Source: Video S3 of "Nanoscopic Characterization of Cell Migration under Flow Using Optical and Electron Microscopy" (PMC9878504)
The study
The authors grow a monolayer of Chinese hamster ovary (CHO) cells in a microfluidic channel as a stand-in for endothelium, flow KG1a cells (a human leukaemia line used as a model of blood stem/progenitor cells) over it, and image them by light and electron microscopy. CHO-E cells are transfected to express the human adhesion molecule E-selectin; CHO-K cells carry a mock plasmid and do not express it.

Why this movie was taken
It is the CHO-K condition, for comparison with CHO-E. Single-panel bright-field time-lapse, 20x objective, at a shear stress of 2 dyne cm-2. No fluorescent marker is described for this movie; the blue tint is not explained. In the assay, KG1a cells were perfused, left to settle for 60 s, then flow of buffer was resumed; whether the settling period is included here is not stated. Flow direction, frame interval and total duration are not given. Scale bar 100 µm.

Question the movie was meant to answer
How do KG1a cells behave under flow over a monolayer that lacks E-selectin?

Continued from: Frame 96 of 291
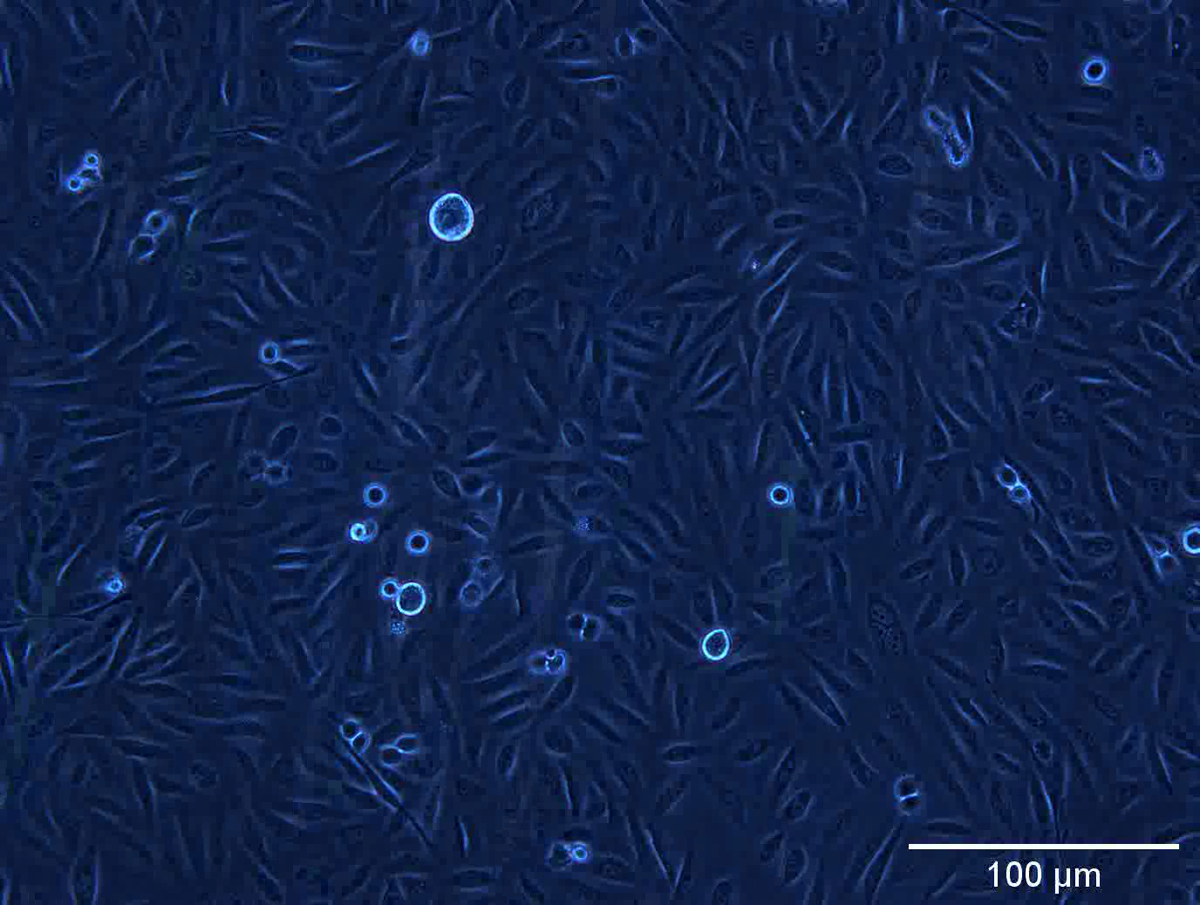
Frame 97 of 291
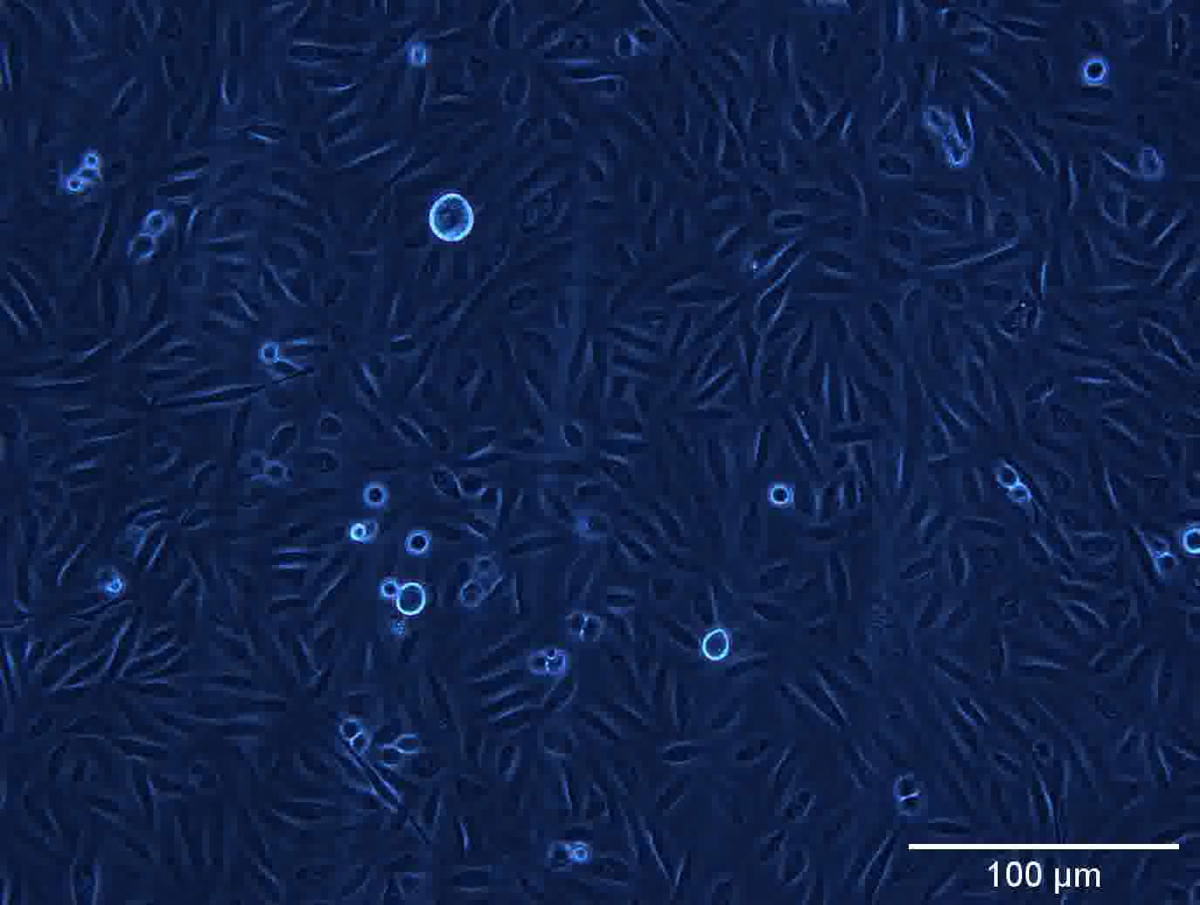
The newcomer is still being braked against the monolayer while other material passes freely. In this single frame it advances about 4 µm downstream, at the upper end of its earlier pace (roughly 1.5 to 4.5 µm per frame), and remains a compact body less than a cell diameter from where it was. Its contacts are therefore yielding under drag without either arresting it or releasing it. One step cannot show whether it is speeding up towards detachment, as the two creeping cells did, or whether it is rotating.

About 30 broad streaks parallel to its path now lie along different lines from those in the previous frame. They probably mark suspended cells crossing too fast to be resolved, each drawn out far beyond one cell diameter within the exposure. None of them sharpens into a second slowed body, which supports continued passage without capture.

The largest round cell does not slip measurably, and the other round cells and the monolayer hold.

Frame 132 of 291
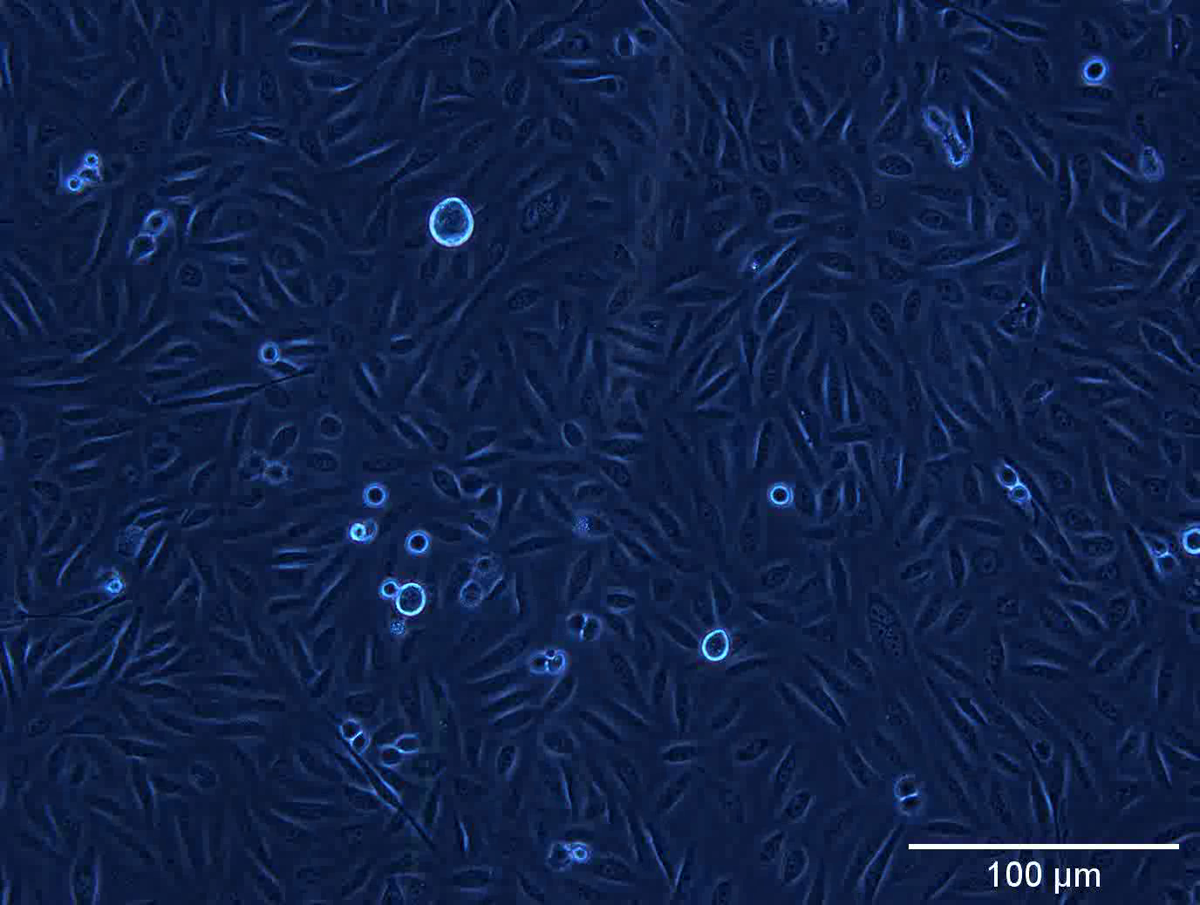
The newcomer fails to keep its hold on the monolayer, so whatever slowed it was neither firm adhesion nor sustained rolling. It blurs along the flow at frame 98 and by frame 99 lies about 18 µm farther downstream, some three times faster than its earlier average of about 3 µm per frame. A smeared patch then stays at that place and is gone by frame 109 with no new round body downstream. Whether it paused there or had already left cannot be decided, because compression may have kept an old image in place. The late jump resembles the speeding up of the two cells lost before it, and fits a few short-lived nonspecific contacts failing with no E-selectin to replace them; its identity and rotation stay unresolved.

The largest round cell slips nearly 2 µm downstream and narrows slightly at its upstream end, perhaps because drag stretches it against a remaining attachment. The other round cells and the monolayer hold. About two dozen streaks still cross the field at frames 109 and 121, fewer than before, so the suspended cells are probably washing out, and none of them is visibly captured.

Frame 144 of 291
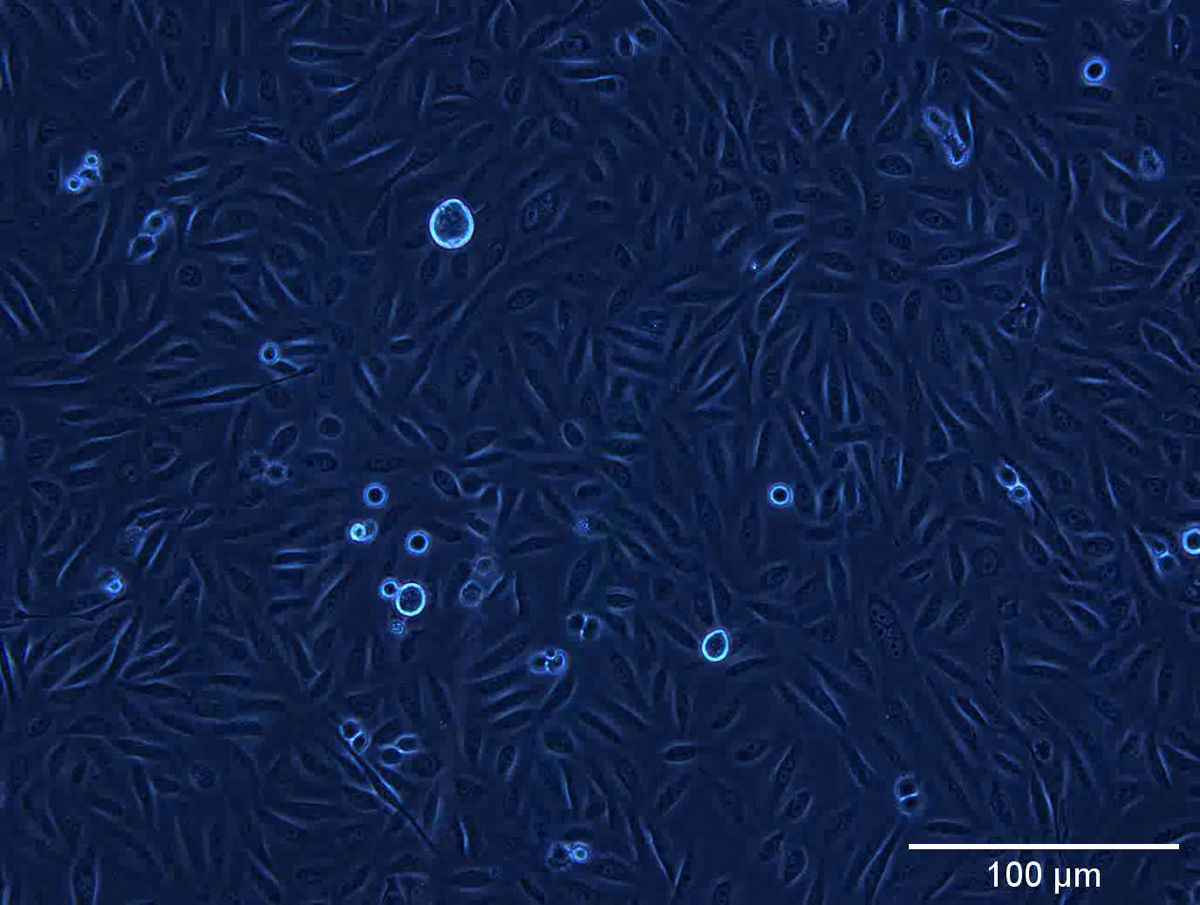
The round cells still on the monolayer are in a stable standoff with flow: none clearly detaches, and no newcomer is caught. After the early losses, those left probably have enough contact area or adhesion to resist 2 dyne cm⁻². Their hold does not depend on E-selectin, and many may be rounded CHO cells anchored by their own matrix contacts.

The largest round cell is the exception. It slips another 0.7 µm or so downstream and keeps its tapered upstream end. That pace is no increase over before, so it lacks the acceleration that preceded the earlier creep-then-release events.

Meanwhile, a broad streak crosses the upstream half of the field at frame 132, and a collinear one crosses the downstream half in the very next frame. They are probably one suspended cell moving more than 100 µm per frame, far beyond the pace of any braked cell here. About fifteen streaks cross at frame 133, fewer than before, and none turns into a slow, sharp body, as expected where the wall offers no selectin, although their height above it is unknown.

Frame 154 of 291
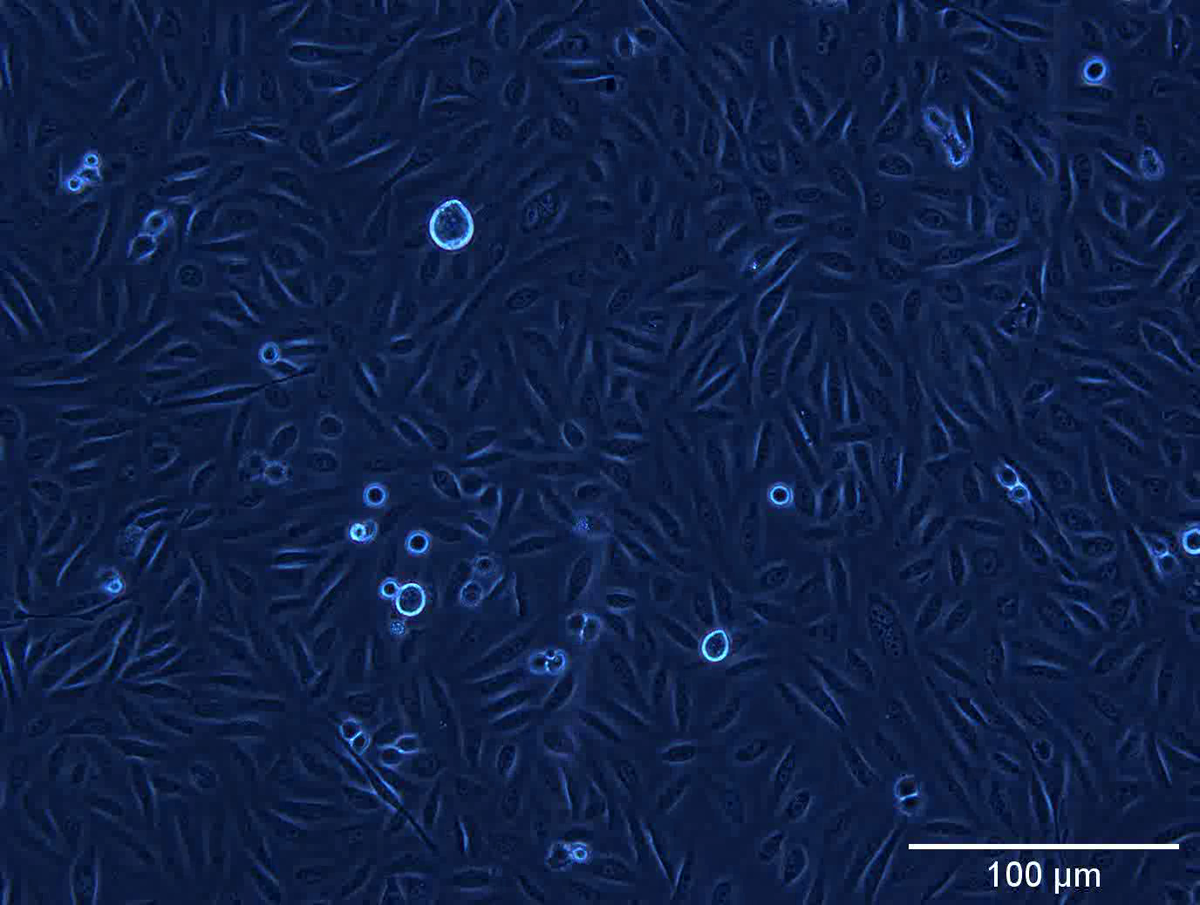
The monolayer continues to let suspended cells pass while gripping the round cells already on it. No round cell clearly detaches and none is newly caught. The largest round cell moves by about 0.4 µm, close to the measurement limit but near what its steady earlier creep predicts for so few frames, so its contacts are probably still giving way slowly.

A second bright round cell, farther downstream, is also drawn to a point at its upstream end and stays fixed. This fits a body pulled by flow against an upstream anchor, but a rounding CHO cell keeping part of its old attachment could look the same.

About a dozen flow-parallel streaks cross at frame 145. At frames 152 and 153 one bright streak occupies the middle and then the downstream part of the same line, so it is probably a single passing cell that covers roughly 100 µm per frame. None condenses into a slow, sharp body like the earlier newcomer. That agrees with inefficient capture without E-selectin, although the passing cells cannot be identified.

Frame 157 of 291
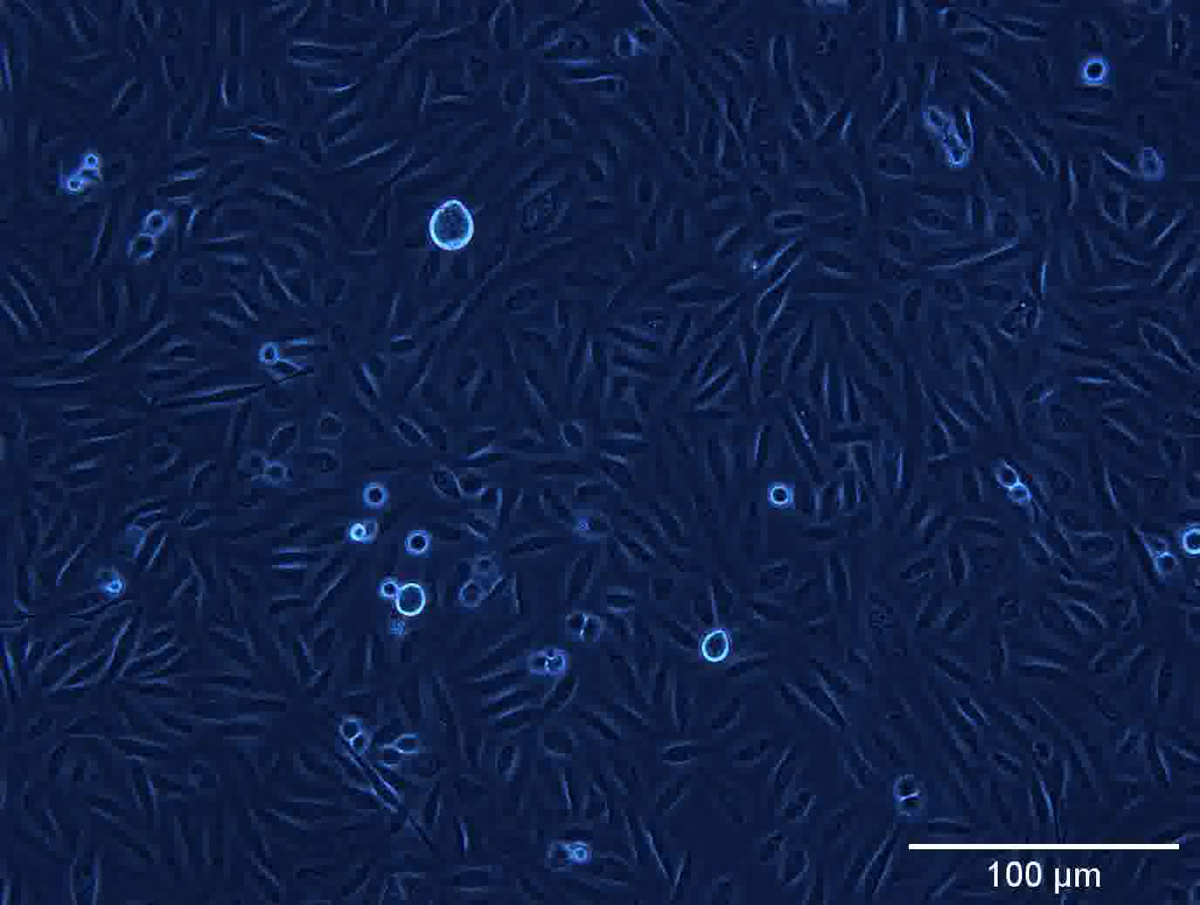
The attached round cells and the monolayer hold against flow over these three frames, with no clear detachment, arrest or measurable slip, including by the largest round cell. This is too short a window to show its slow creep, which would amount to only about 0.1 µm.

The pointed cell farther downstream also stays fixed. A thin line runs upstream from its tip, and a fainter one seems to leave its side across the flow. The upstream line lies where it lay in frame 1, between two CHO cells, so it is more likely an edge of the monolayer than a tether drawn out by drag. A retraction fibre, the old attachment a rounding CHO cell leaves behind, remains possible, so the cell's identity stays open.

About half a dozen sharp flow-parallel streaks cross at frame 157, probably suspended cells passing unslowed, and there are now clearly fewer than before. The monolayer's softer nuclei in the last frame reflect compression, not a cellular response.

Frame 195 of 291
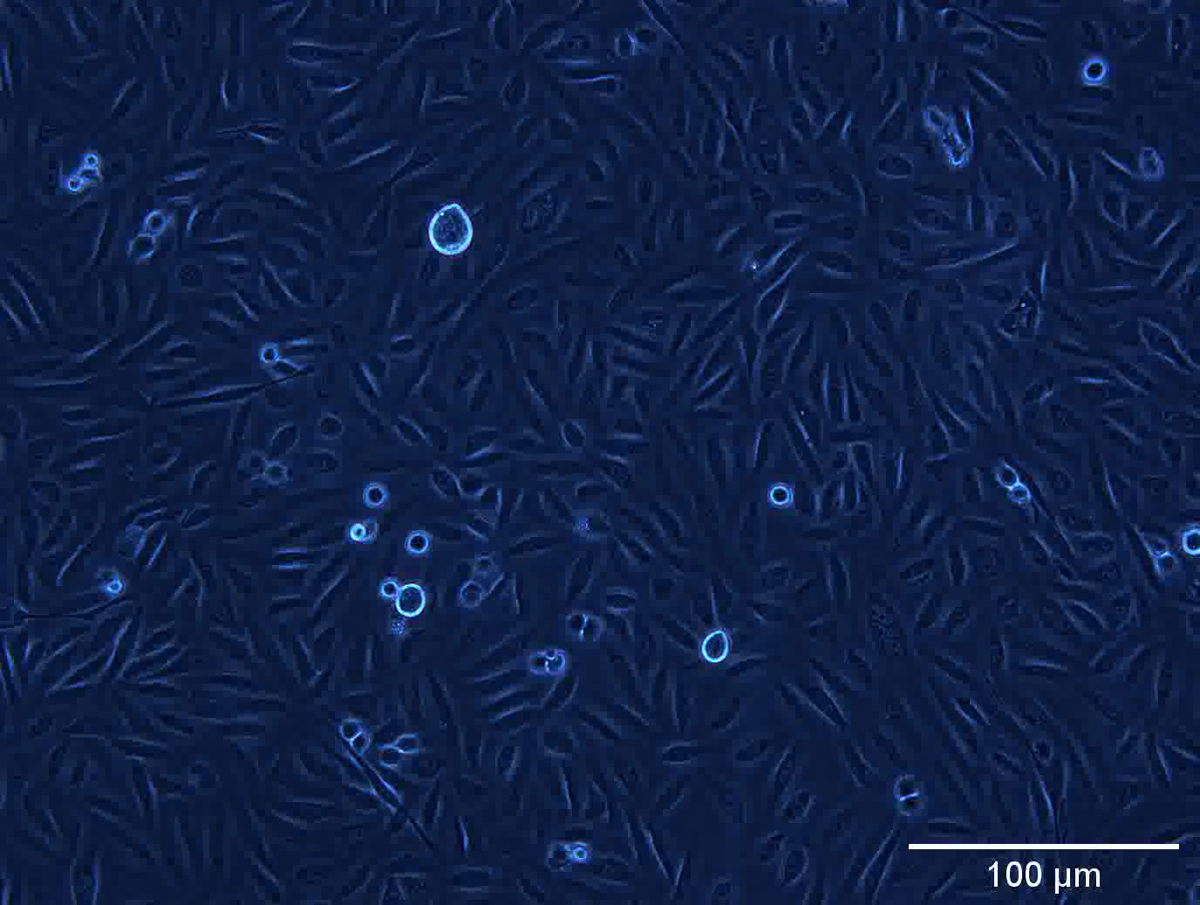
The largest round cell keeps yielding to flow at a slow, steady pace. Its body shifts roughly 1.6 µm downstream over these 38 frames, while its upstream end draws into a clearer point. Drag on the exposed body, resisted by an attachment at its trailing edge, would give this shape, probably as the remaining contacts stretch or peel gradually. The slip is no faster than before, without the acceleration that preceded the earlier creep-then-release events. A rounding CHO cell pulling away from old attachments could look much the same, and rotation is not resolved.

The other pointed cell and the remaining round cells hold their places over an intact monolayer, with no clear detachment or new capture. Only three or four streaks cross at each of frames 169, 181 and 193, so few suspended cells are still passing. Lasting attachment without E-selectin is therefore real here, but these cells were already held, so it does not demonstrate capture from flow.

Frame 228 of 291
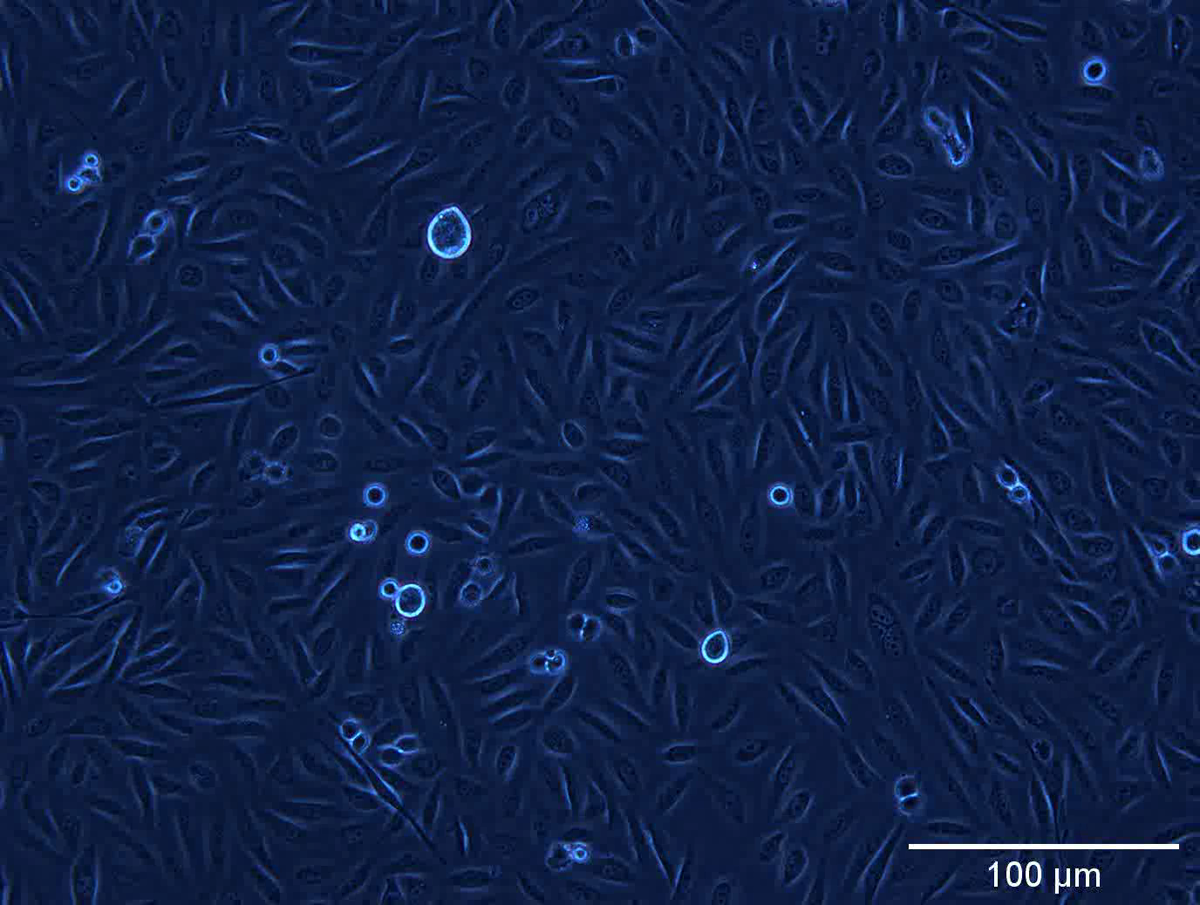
The largest round cell keeps yielding to drag without letting go, which suggests that its contacts slip or peel slowly instead of failing in a cascade. It moves about another 1.2 µm downstream over these 33 frames, much the same pace as before, and the body is now a clearer teardrop pointing upstream. The tip shifts as far as the opposite end, so the attachment itself is giving ground, because pure stretching would leave the tip fixed. A rounding CHO cell retracting from old adhesions remains possible.

The other pointed cell also looks slightly sharper at its upstream end, but it does not measurably move, and varying compression could account for that.

The other round cells and the monolayer hold, with no clear detachment or new arrest. Three or four streaks still cross at frames 205 and 217, probably stray suspended cells that pass without slowing. This adds to the evidence for lasting attachment without E-selectin, and gives only a sparse test of capture.

